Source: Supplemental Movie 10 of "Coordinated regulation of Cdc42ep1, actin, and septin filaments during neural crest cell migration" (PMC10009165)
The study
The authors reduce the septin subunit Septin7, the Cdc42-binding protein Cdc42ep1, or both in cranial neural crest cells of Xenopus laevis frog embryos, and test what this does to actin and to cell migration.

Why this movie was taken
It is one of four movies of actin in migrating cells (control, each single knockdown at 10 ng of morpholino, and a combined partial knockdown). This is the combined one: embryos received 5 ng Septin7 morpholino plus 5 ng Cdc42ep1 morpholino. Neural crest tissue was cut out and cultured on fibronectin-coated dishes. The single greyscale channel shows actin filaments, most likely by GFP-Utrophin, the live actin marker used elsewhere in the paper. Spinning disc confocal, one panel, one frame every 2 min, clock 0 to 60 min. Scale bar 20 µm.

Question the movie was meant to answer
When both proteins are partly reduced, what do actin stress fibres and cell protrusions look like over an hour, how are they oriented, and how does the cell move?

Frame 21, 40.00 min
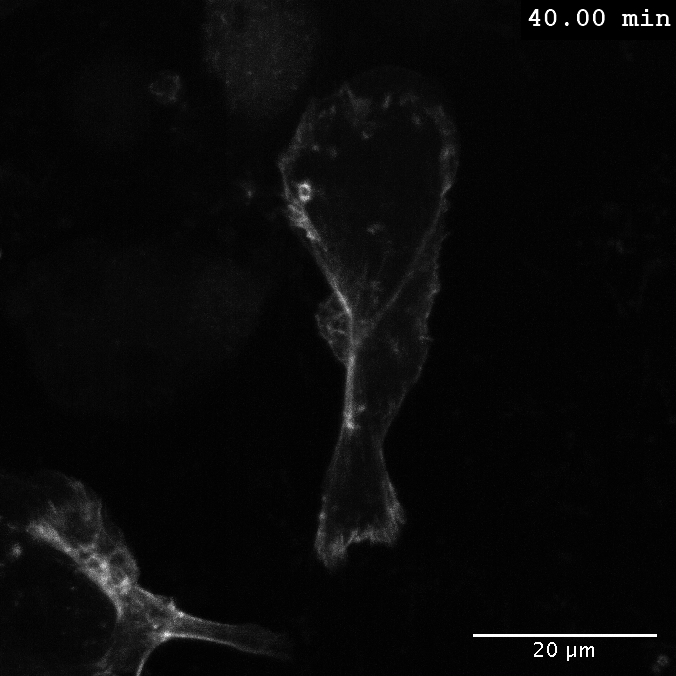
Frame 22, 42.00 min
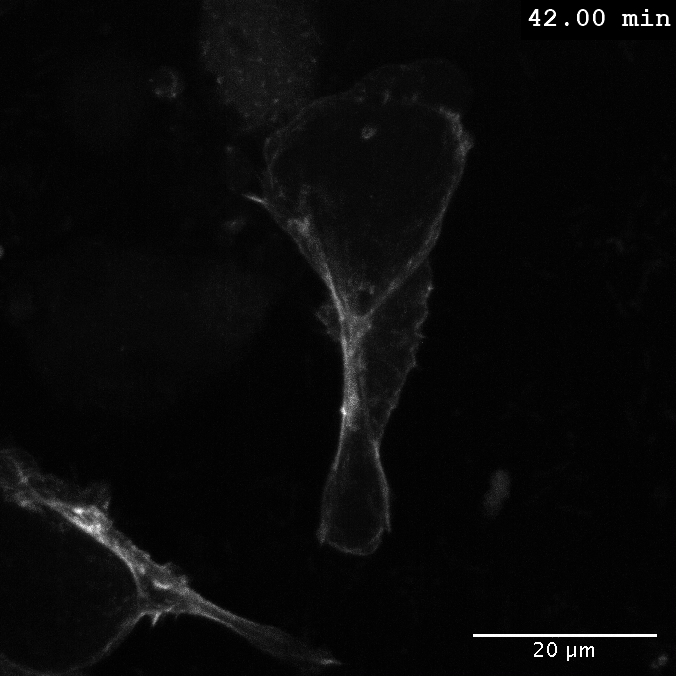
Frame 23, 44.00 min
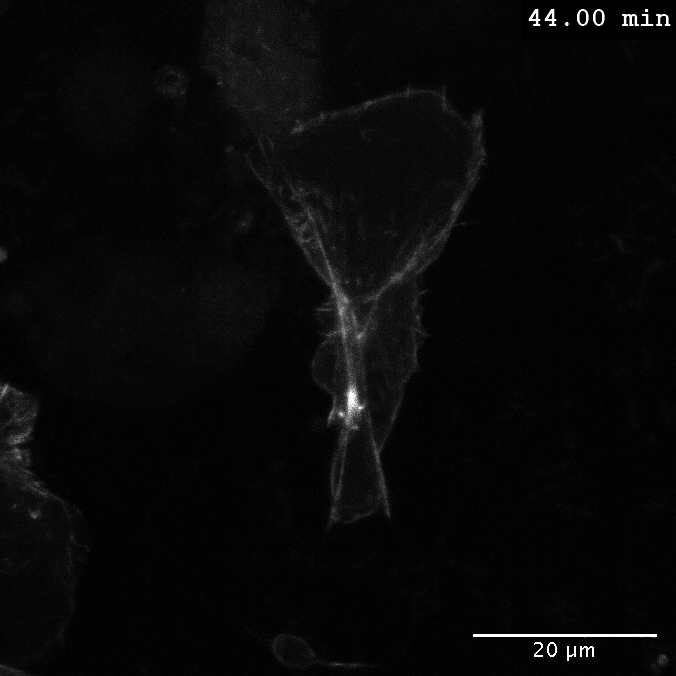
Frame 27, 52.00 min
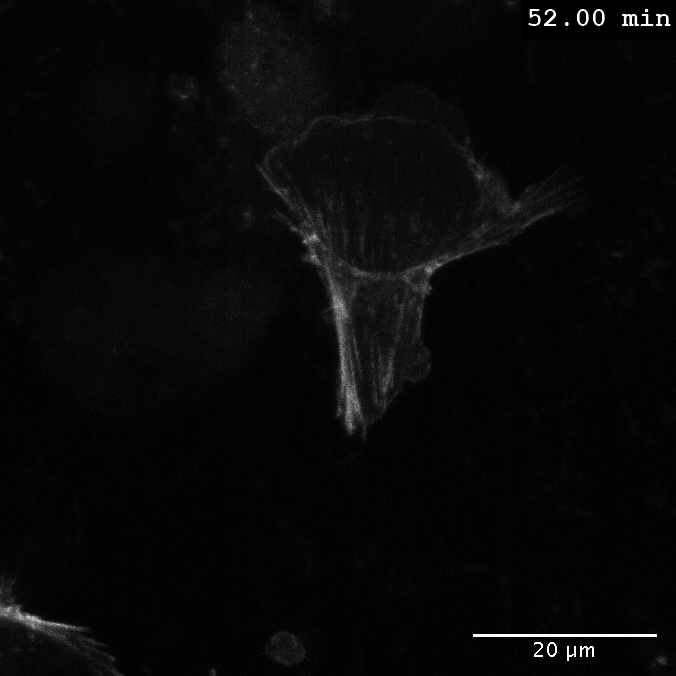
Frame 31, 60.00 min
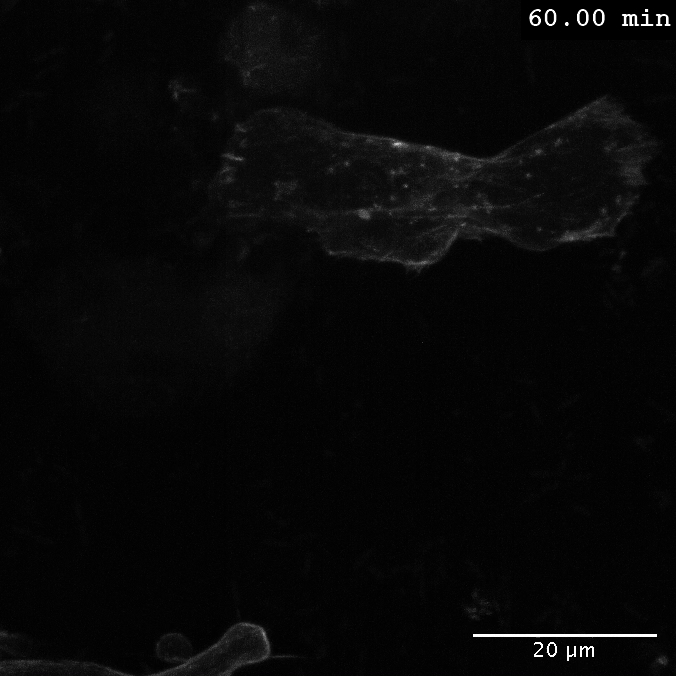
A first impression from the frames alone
Flank ruffling and a sharp transverse arc seem to alternate frame by frame. Seen: the flank facing the rounded neighbours ruffles at 46, 50 and 54 min and is collapsed or reduced to spikes at 48, 52 and 56 min. The opposite flank follows at 46, 48 and 50 min, then keeps a process. The transverse arc is faint at 46 and 50 min and sharpest at 48 and 52 min, roughly when the flanks are collapsed. The third cell may do something similar (fan at 16, taut cable at 18, fan at 20 min). Known: myosin and Arp2/3 networks can compete and oscillate in other cells. Inference: the cell may switch repeatedly between contracting the arc and protruding at its ends. A 2 min interval is at the sampling limit, so the true period could be shorter. Small focus changes could also mimic part of the arc signal.

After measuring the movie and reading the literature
A frog cell alternates ruffling and a band
In one frog neural crest cell filmed every 2 minutes, a ruffling flank and an internal actin band rose and fell in opposition for about 12 minutes; this is real in the pixels, but three repeats in one of one central cells cannot show a rhythm, a mechanism or an effect of the treatment.

The decisive tests are missing: images every few seconds, z-stacks, a myosin marker and more cells. What follows is one episode in one central cell.

A migrating cell must push its edge out and pull itself in. The first reader suspected this cell did the two in turn. The pattern is in the pixels. Between 44 and 56 min the transverse actin band had ridge contrast 22, 11, 37, 8, 22, 4, 16, while bright actin on the flank beside the rounded neighbours went 10, 32, 14, 32, 13, 51, 17 um2. Seven of seven steps from 42 min are opposed, and the correlation survives six choices of threshold and box. The opposite flank joins from 46 to 50 min and then keeps a long process.

The microscope did not flicker in focus. Substrate specks stay sharp and still, and tail fibres do not dim with the band; blur strong enough to erase the band would have erased both. Yet fibres in the body vary partly with the band, so a local change in height remains possible.

The simplest reading is ordinary ruffle withdrawal, with edge actin lining up with the band as the edges draw in. The band does run into the concave free edges. But contraction is inferred. The cell is narrower in only two of four sharp-band frames, and at 54-56 min its span does not change. Total signal falls as the band rises, so transfer of actin is not shown. At 46-48 min the tail snapped forward by about 9 um, which may account for that repeat.

Rhythm is the weakest part: three repeats, at exactly every second frame. Of four movies, this flank has the largest strict alternation. However, other distant places in this same movie also form opposed zigzag pairs at other times, 38 of 41,934 pairs including the late frames. That raises the odds of a chance match, which I put at about 30%. The third cell does not repeat it. The control also forms a band as its tail shortens, so the band needs no knockdown, and one movie per condition says nothing about treatment.

The paper does not report the alternation. Figure 6 skips 48, 52 and 54 min; Figures 5, S1 and S3 do not address it. The nearest paper opened describes minute-scale protrusion and retraction with pulsed Rho and myosin in endothelium. What is left as new is a description of one cell.

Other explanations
1. Chance match of irregular ruffling and irregular arc turnover, about 30%. For: three repeats only; in this same movie other distant boxes also make strict zigzag antiphase pairs over 7 steps (38 of 41,934 pairs, starting at frames 1, 5, 6, 9, 10, 11 as well as 21-23); strict zigzags overall are rarer than random order predicts, 3.8% against 6.9%, so there is no general rhythm. Against: no such pair in the other three movies, and this flank is the only place in four movies where every step after the first exceeds 10 um2. 
2. Self-sustained oscillator switching between contraction and protrusion, about 6%. For: 7 of 7 opposed steps. Against: one episode, at the sampling limit; the opposite flank leaves the pattern after 50 min. 
3. Focus, about 5%. Whole-stage defocus excluded by specks and tail fibres. A band and body fibres changing height together is not excluded. 
4. Repeated contact collapse against the rounded neighbours, about 1% alone. The flank abuts them, but the far flank also collapses at 48 min.

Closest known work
Nearest opened: PMC11378911 (passages). Endothelial cells show random protrusions of 4.21 +/- 0.75 min and retractions of 5.03 +/- 1.10 min, with pulsed Rho then myosin in retractions. Same: minute-scale edge alternation. Differs: endothelium, myosin and Rho measured, no central arc in the passages I read, and slower than the apparent 2 min phases here. 
PMC4167701 (passages): fibroblasts on fibronectin protrude 38 +/- 30 s and retract 28 +/- 21 s, blocked by MLCK inhibition. Same: cyclic edges on fibronectin. Differs: faster and about 1.3 um in size. 
PMC3646481, Burnette 2011 on actin arcs: could not be opened; from memory, arcs form from edge actin during retraction. A lead, not a test. 
PMC7380942 (abstract opening only): Rac/Rho oscillations and protrusion-retraction. PMC8391736 (abstract opening only): invaginated actin arcs and myosin II. 
Left as new: only the description of opposed flank and arc signals in one neural crest cell. No match found in nine searches.

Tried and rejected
Whole-cell segmentation failed through threshold holes and merging with neighbours, so whole-cell area and the a check alternation counts are not used. Drift, saturation, repeated frames and stage defocus tested and rejected as causes. A movie-wide every-other-frame artefact is not supported. Repeat in the third cell measured and not found. The control ridge measure (26.5 to 15.3 in frames 26-31) includes part of a bright node and changes position, so it says a band is present, nothing about rhythm. The idea that septin loss makes the band unstable was dropped: one cell per condition.

